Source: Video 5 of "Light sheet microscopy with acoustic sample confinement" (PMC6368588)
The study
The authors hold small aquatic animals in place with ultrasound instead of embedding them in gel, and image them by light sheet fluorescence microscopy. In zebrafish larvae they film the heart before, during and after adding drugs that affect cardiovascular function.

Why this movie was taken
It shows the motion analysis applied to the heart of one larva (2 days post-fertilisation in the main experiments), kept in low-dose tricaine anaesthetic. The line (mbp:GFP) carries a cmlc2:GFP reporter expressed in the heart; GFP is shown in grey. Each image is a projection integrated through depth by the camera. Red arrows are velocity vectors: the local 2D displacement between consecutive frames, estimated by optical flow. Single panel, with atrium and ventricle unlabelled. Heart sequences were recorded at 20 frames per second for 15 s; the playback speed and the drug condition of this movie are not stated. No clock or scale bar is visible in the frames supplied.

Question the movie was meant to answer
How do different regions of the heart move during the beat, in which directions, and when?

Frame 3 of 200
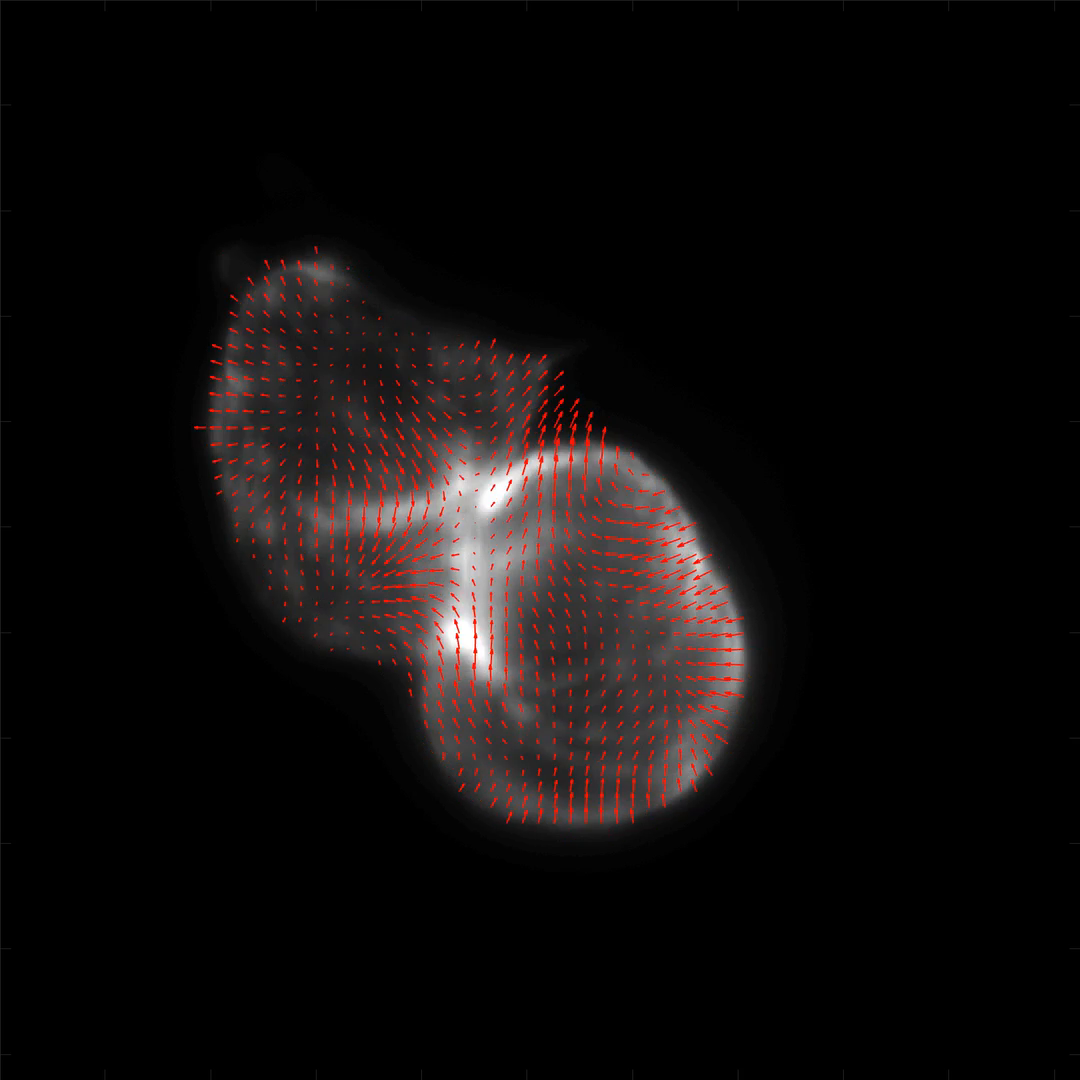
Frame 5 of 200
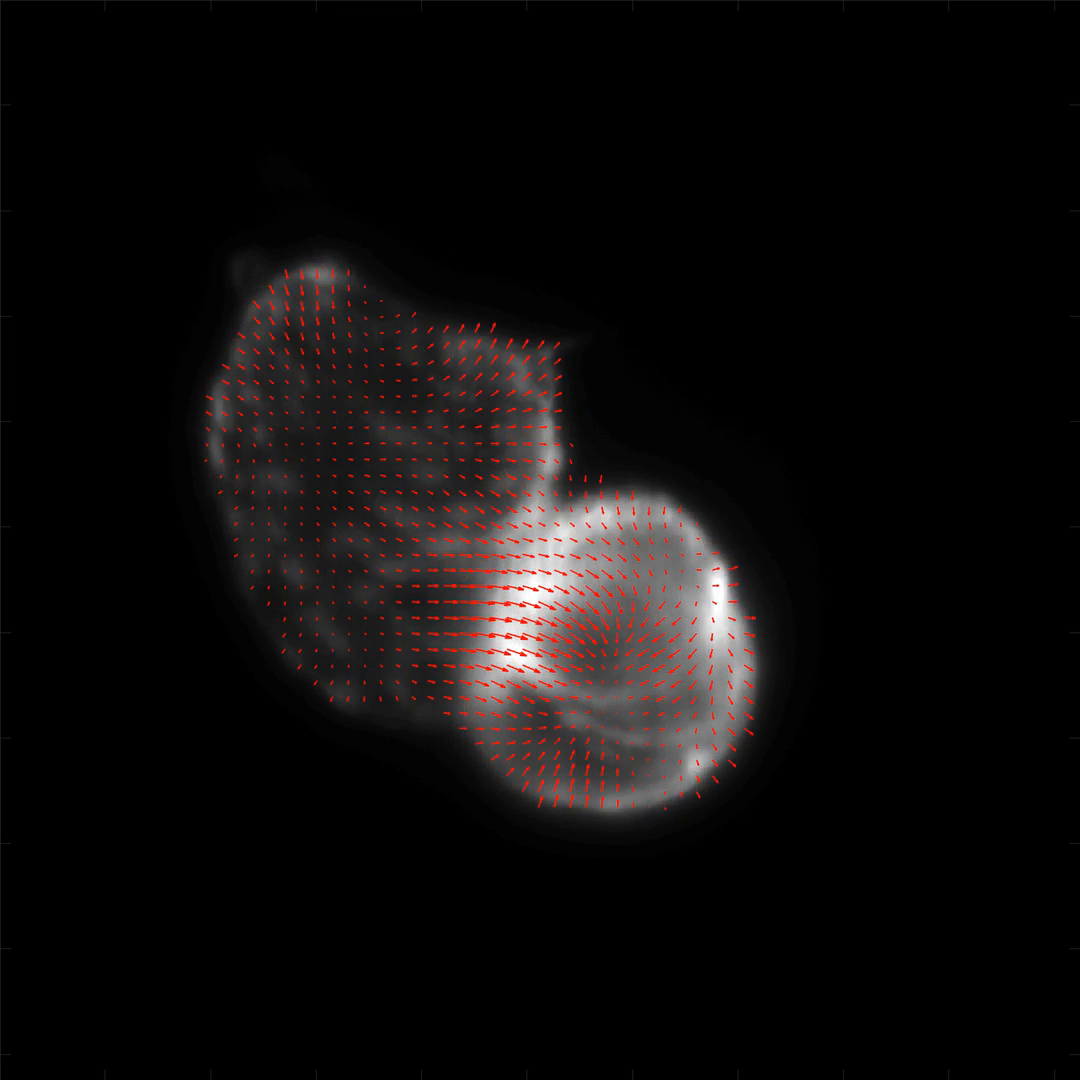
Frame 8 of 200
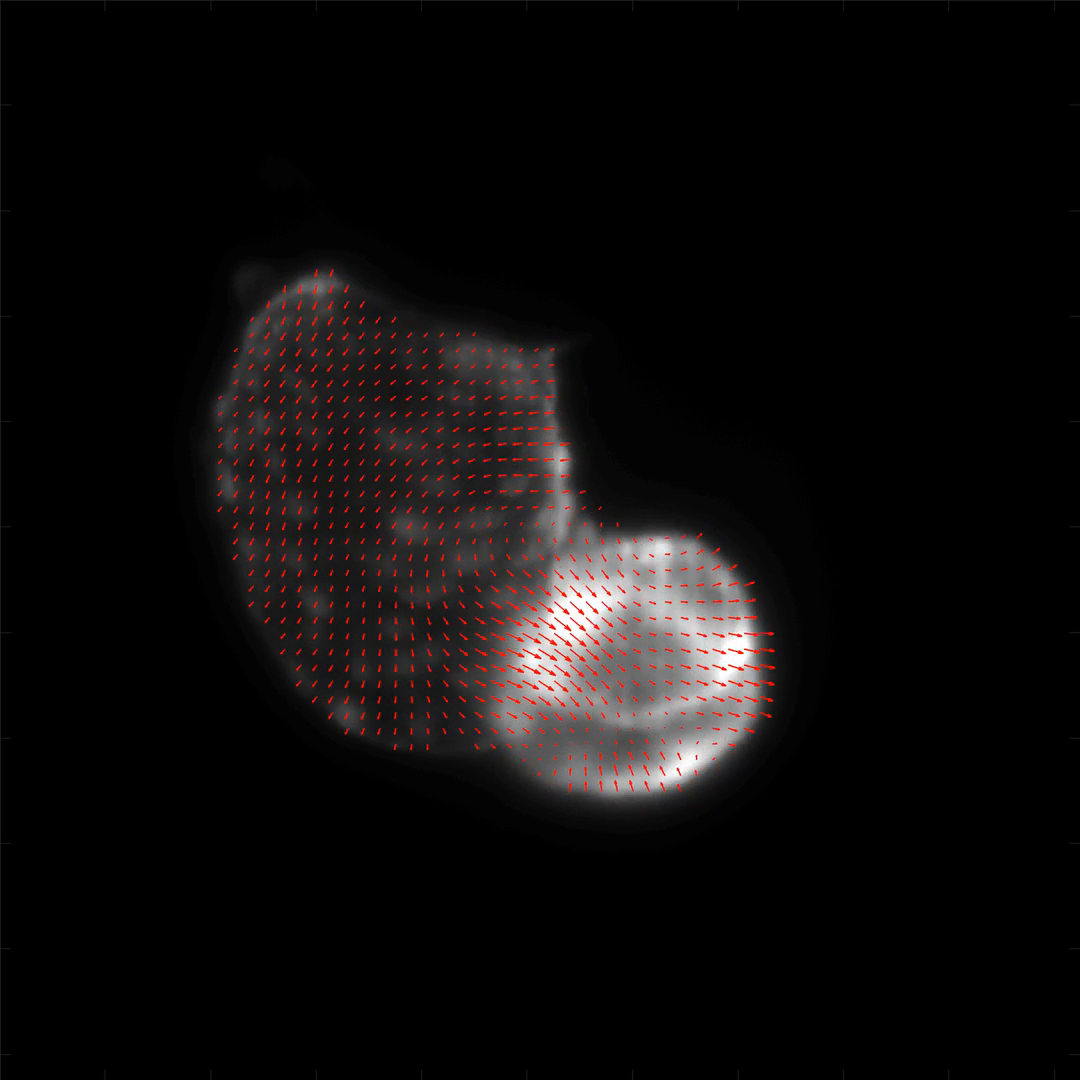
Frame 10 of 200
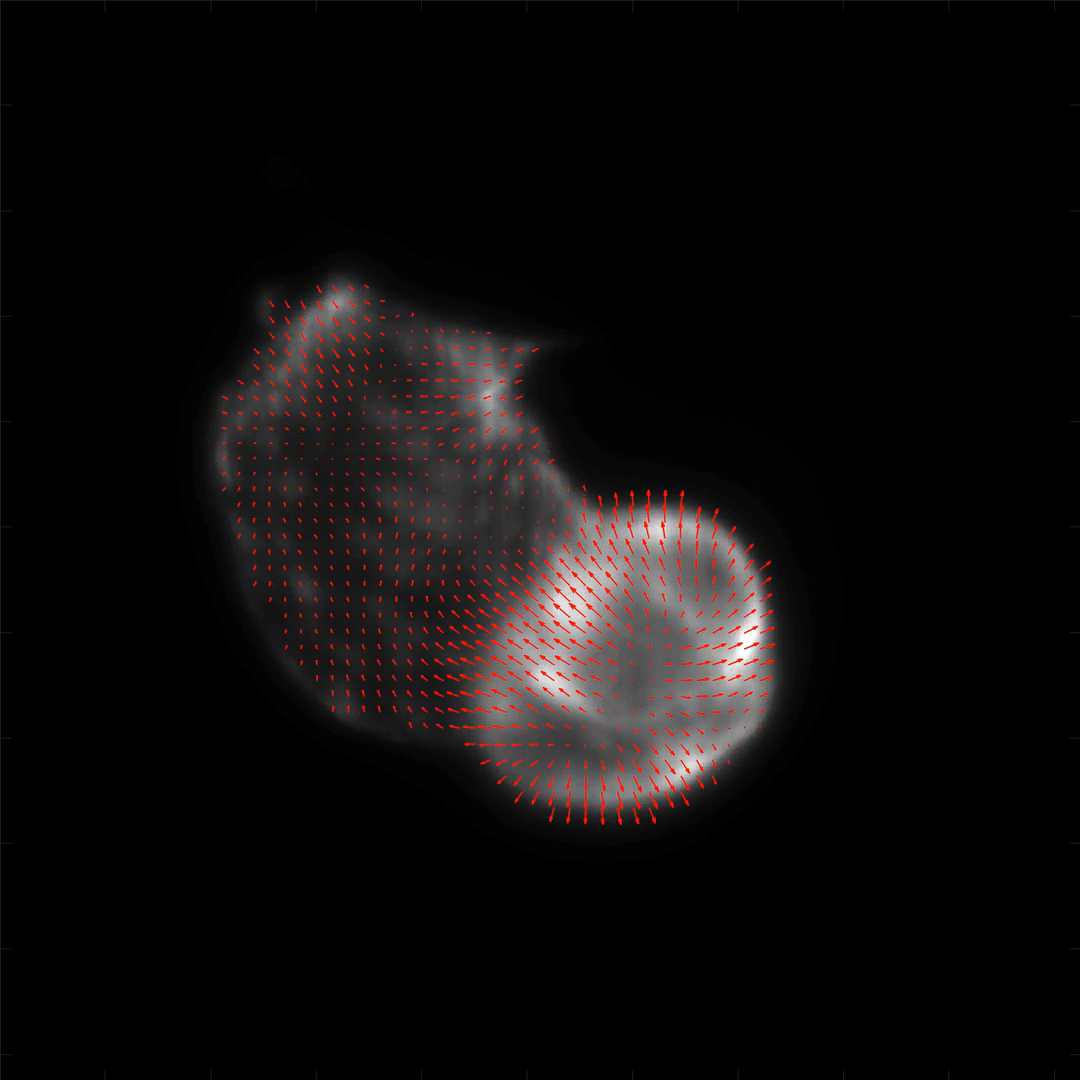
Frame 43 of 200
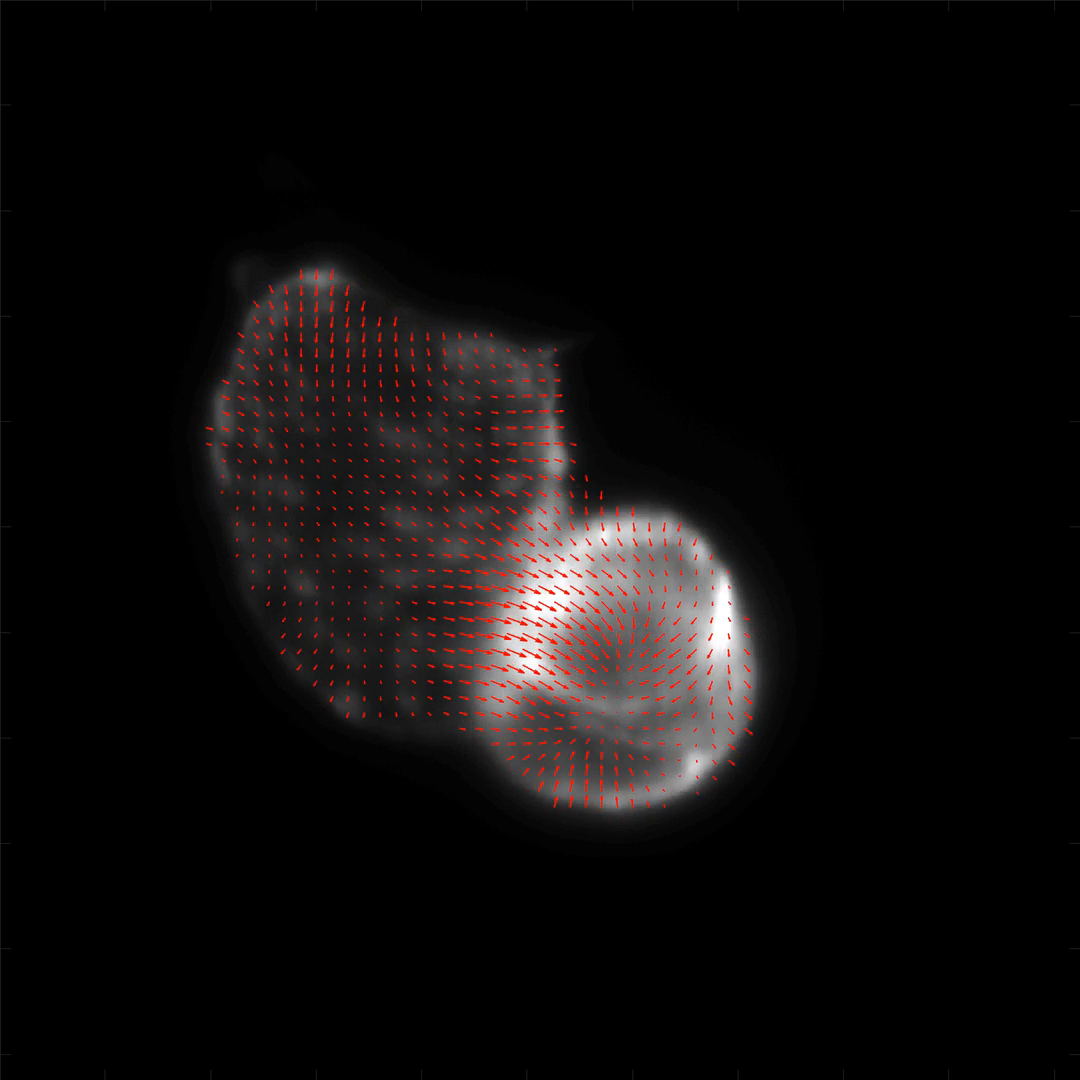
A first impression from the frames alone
The atrium may refill behind its contraction while still emptying ahead of it. Seen: in frames 3, 12 and 40 a bright band runs from the canal into the atrium and divides it. The far part is already rounded with outward vectors, while the lower part is still withdrawn. The notes record the re-expansion but not the functional consequence. Inference: if the band closes or narrows the lumen, the chamber fills and ejects at once, a peristalsis-like mode that would smooth venous inflow. Passive reshaping by the enlarging ventricle is an alternative.

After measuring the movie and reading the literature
Atrium re-expands behind its own contraction wave
In one larval zebrafish heart, on 22 of 22 beats sampled, the outline of the upstream part of the atrium was already widening while the downstream part was still shrinking; blood flow and volume were not measured, so whether it fills and empties at once is untested.

What is missing comes first: blood flow, chamber volume and closure of the lumen in depth cannot be measured in this single depth-integrated view, and there is one larva. The one closure test possible went against a seal: in the image plane a dim gap stays open between the bright flanks of the ring.

What is seen is firm. The atrium (dim chamber, left; identity confirmed in peer review) does not contract all at once. Sorting 200 frames by beat phase, period 9.316 frames, shows a paired bright indentation forming at the upper end and moving toward the canal. The upper-left wall is most inward at phase 0.04 and the bottom wall at about 0.20. Between these times the two parts move oppositely. In raw frames, 25 of 26 steps show the upper part widening while the bottom edge withdraws, in 22 of 22 beats, against 0 of 80 control steps; the authors' strain movie agrees in 29 of 31 frames, against 0 of 78. The upper part widens on both sides, so the atrium is not merely sliding.

Some measurements went the other way. The area version of the test holds at thresholds 16-22, in 13 of 26 steps at 26 and in none at 30, probably because the relaxed atrium is about that dim. Divergence has the wrong sign at the edges of the window in some thirds of the movie, and small opposed steps also occur in late diastole. The first reader's frames 2-12 and 40 type of pattern is right, frame 3 is at the turning point, and frames 23 and 69 come after it. By then the band is a one-sided fold.

A travelling contraction with relaxation behind it is the best account of the walls. The filling ventricle may flatten the lower part, since its maximum nearly coincides with that minimum, but the change starts at the far end. Whether the upper part fills from the veins or by slip back through the ring is untested.

The paper names only atrial contraction. Fig. 3c and Video 6 display the pattern without comment, and Fig. 5d gives one atrial amplitude. The sequence is known at this age: contraction starts at the inflow and continues through the atrium (PMC3473062), and a ring-like activation front leaves the sinus venosus (PMC5747520). Only the measured overlap is left as new, and it follows naturally from such a wave. The deciding test is labelled red cells on both sides of the ring with fast volumetric imaging.

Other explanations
1. Passive reshaping by the filling ventricle (about 15% as main cause; likely contributes below). For: ventricular maximum (0.14-0.18) is close to the lower atrial minimum. Against: the indentation starts at the far end and moves toward the ventricle, and upper area grows until 0.39, after the ventricle has begun to shrink.
2. Whole-atrium translation or rotation (under 5%). Against: upper width grows on both sides, top edge steady.
3. Reflux: blood slips back through an open ring and refills the upper part from within the atrium (about 35%, compatible with the wave). For: no closure in plane. Not testable here.
4. Projection artefact: depth motion changes outline without volume (about 15% for a material share). For: single depth-integrated view. Against: coherent wall brightening and opposite strain.
5. Sampling, threshold or flow artefact (under 5%). For: area test fails at thresholds 26-30. Against: thresholds 16-22, the width test up to 26, and the strain movie agree, with controls 0 of 80 and 0 of 78.

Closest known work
Nearest: PMC3473062 (opened): at 2 dpf, contraction starts in the inflow region (venous pole), continues in the atrium, then the ventricle. Same sequence at the same age. Left as new: only the measured overlap of upstream re-expansion with downstream shortening, in one larva.
PMC3751826 (opened): at 20-30 hpf, peristaltic atrial motion from inflow tract to canal, the following wave preventing reversal into the inflow. Earlier stage; no regional areas in the passages read.
PMC5747520 (opened): ring-like activation front from the sinus venosus at 52 hpf; activation compatible with peristalsis at 36 hpf, fast across the atrium at 52 hpf. Calcium in uncoupled hearts, no mechanics.
PMC9409458 (opened): review; whether the early tube is a peristaltic or suction pump is disputed, and about 50 samples per beat are advised.
PMC10283270 (opened): 4D light sheet of both chambers, 3-7 dpf; no regional atrial sequence in passages read.
PMC11354783 (opened), PMC7403774 (opened): background only.
PMC2773112 (abstract seen; not in the open collection): retrograde flow between chambers.

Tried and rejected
TV-L1 material tracking gave no output. ILK tracking through the whole beat collapsed points onto lines and was discarded; short-step divergence is noisy and is supporting evidence only. Left-edge traces below row 150 jumped and lower-wall stations failed at thresholds 30 and 38. Area test rejected above threshold 22. Translation tested and rejected. Frames 23 and 69 rejected as examples. An earlier beat count from a looser list is replaced by a check.

